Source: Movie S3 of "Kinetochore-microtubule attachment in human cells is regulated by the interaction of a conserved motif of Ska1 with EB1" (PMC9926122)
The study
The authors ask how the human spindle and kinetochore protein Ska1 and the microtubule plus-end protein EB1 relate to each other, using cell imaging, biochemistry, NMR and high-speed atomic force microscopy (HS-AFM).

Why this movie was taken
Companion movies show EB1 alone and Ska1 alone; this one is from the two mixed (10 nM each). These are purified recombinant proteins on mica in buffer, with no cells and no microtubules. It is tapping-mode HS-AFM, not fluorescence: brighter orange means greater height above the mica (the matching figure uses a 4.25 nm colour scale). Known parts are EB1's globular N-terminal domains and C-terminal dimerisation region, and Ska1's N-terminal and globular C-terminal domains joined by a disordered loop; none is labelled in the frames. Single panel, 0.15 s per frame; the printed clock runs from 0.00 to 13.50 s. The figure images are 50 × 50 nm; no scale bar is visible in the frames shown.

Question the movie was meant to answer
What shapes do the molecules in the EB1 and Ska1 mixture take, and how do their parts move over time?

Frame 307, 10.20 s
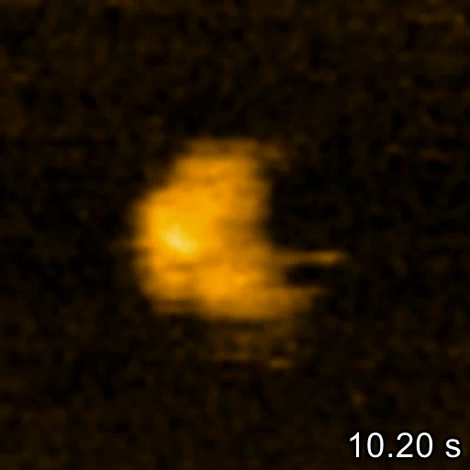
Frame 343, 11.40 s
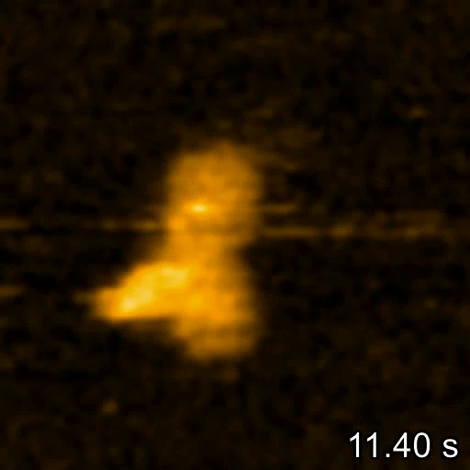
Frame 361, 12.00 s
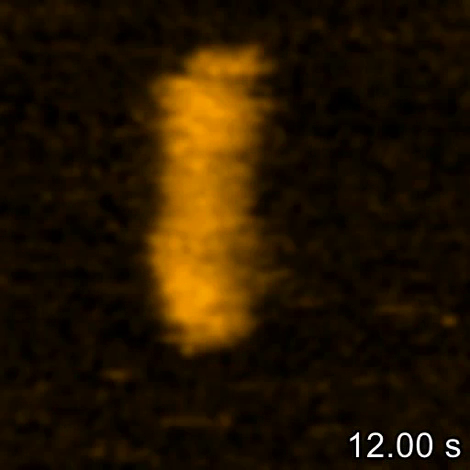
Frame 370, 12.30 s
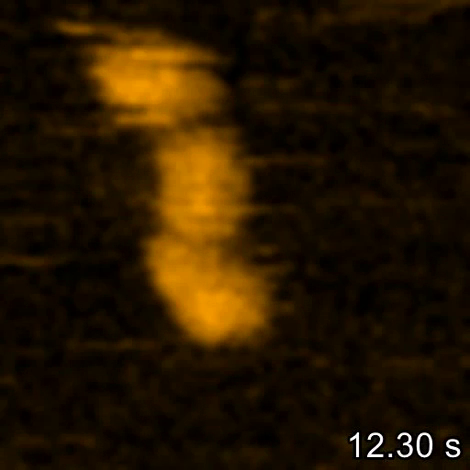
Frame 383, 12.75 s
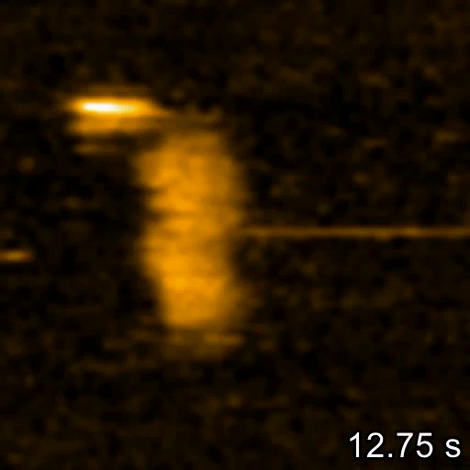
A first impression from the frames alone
Abrupt one-way switch from a stacked particle to a long flat chain, with tip disturbances just before it. Seen: for over 11 s the parts rearrange within a compact particle. Scan-line streaks cross the waist at 11.40 s and a very strong spike crosses the arm at 11.55 s. By 11.85 s the arm is gone, a block lies beside the far end, and by 12.00 s the particle is a flat rod. It does not repack before the movie ends. Inference: either a weak contact holding the compact form broke spontaneously, or the tip pulled it open. If spontaneous, the assembly has distinct compact and extended states rather than continuous wobble. The spike may be the cause, or may record a domain already lifting off the mica.

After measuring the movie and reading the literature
One tethered domain swings out of a complex
In the one filmed protein complex, a knob that stuck out from one side for over 11 seconds moved across to the other side and then to one end, lengthening the complex while its core kept its size, a move the authors already picture and describe.

What cannot be tested comes first. The film shows one opening of one complex, with no label and no change of tapping force. The cause and the identity of the moving part are therefore untested.

What is seen is clear. For 78 scans the particle is a rod with a knob, and the knob sticks out to the left by more than 2.5 nm in 75 of them. Length is then about 23 nm; it reaches 33.7 nm at 12.00 s. The first reader's sheet missed the scan at 11.70 s. There the left knob is gone and a block lies on the right flank; one scan later it is at the upper right, then on the end. The rod keeps its lower edge and nearly its width. So this complex does not unpack into a chain. Most simply, one tethered domain moves, and it keeps swinging afterwards. It does not return in the last 11 scans, too few to call the change one-way.

Some results speak against a tidy story. The compact form was not static: the knob shrank into the outline around 7.8 to 8.7 s and a right bulge came and went at 8.10 to 8.25 s. Footprint and the brightness sum rose by about 24% and 14%, so a newly landed molecule is not excluded.

The tip remains a possible cause. Two strong spikes hit the compact particle. One shares its scan with that brief bulge, the other lies in the last compact scan. But only one of two was followed by opening, and the knob had swung outward at 11.40 s, before the second spike, and was still on the left in the spike scan. Row order was not recoverable. Published work points both ways: tips can break streptavidin-biotin, yet gentle tapping is held harmless to disordered chains. I put a tip contribution at even odds.

Movie S1, EB1 alone, shows a domain separating and returning; Movie S2, Ska1 alone, shows two domains with a changing gap. Neither contains the docked complex.

The source paper reports the movement. Figure 4C prints five of these scans with drawings of Ska1 C travelling from the left flank to the right and onto the end, and the text says the same. Figure S3a shows five more complexes, as stills. What is left is that the figure omits the spike scan: a caution for this one complex, not a new finding.

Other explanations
A. The same domain did not relocate (about 20% together).
1. The arm desorbs and another molecule lands, about 12%. For: the 24% and 14% rises. Against: consecutive timing and stepwise path; a domain lying beside the core instead of on it would widen the footprint anyway.
2. The whole assembly switches between two shapes, about 6%. For: 23 to 34 nm. Against: core unchanged; the block keeps moving; n = 1.
3. Splice or display fault, about 2%. Against: clock continuous, each scan unique.
B. Cause of the relocation (untested; not an alternative to the best explanation).
4. Tip contribution, about 50%. For: only two strong on-particle spikes occur in 78 compact scans (8.10 s, score 370; 11.55 s, score 476; next highest 204). The second is the last compact scan, and the first shares its scan with the only right-larger bulge, so 2 of 2 go with a rightward shift. This link was noticed afterwards. The 11.55 s tail points right. HS-AFM can break a far stronger bond.
Against: only 1 of 2 strong spikes was followed by opening; the arm is still on the left in the spike scan and had swung out at 11.40 s, before it; the brightest arm scans, 8.85-10.80 s, opened nothing. Row order, which would show whether the arm survived the spike, was not recovered.
5. Spontaneous release, the spike recording a loose domain, about 50%. For: the earlier swing; a spike on the free domain at 12.75 s (score 421). Against: the spike timing above.

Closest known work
Nearest, opened: PMC9926122 (source paper). Same molecule, scans and movement, already drawn and described. Left over: the omitted 11.55 s spike scan and the open question of tip influence, which is a caution and not a finding.
PMC4894954 (opened, passages): same laboratory and proteins; EB1-Ska1 extended structures on microtubules, in AFM of dried samples; no dynamics of a single complex.
PMC7496922 (opened, passages): tip disrupts streptavidin-biotin, less at set-point ratio 0.9 but not abolished; same concern, different system, with the force test missing here.
PMC9776203 (opened, passages): abstract says tip contact does not alter the dynamic structure of disordered proteins; gives a loss of a few kBT per tap at 1-2 nm and 0.85-0.9. General, not about docked domains.
PMC13411425 and PMC5681550: openings from the search only, not opened; mobile domains seen by HS-AFM in other proteins.

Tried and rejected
Row (slow-scan) order from noise shared across scan boundaries: correlations 0.13 and -0.06, inconclusive. Column direction from smear at particle edges: left 1.30, right 1.23, no difference, so only the spike's tail suggests left to right. Streak count: 13 streaks in 11 scans, but it misses the faint bands at 11.40 and 11.85 s, so a lower bound. Spike score: finds the visible spikes at 8.10, 11.55 and 12.75 s as its three highest. Side-protrusion score: finds the visible flank block at 11.70 s (10.0 nm). Brightness sum as volume: saturating and non-linear. Opening rate from Movie S2: abandoned because neighbours and streaks disturb the segmentation. My first report said the 8.10 s spike "opened nothing"; it did not open the complex, but that scan also shows a short rightward bulge, so the tip estimate went from 45% to 50%.

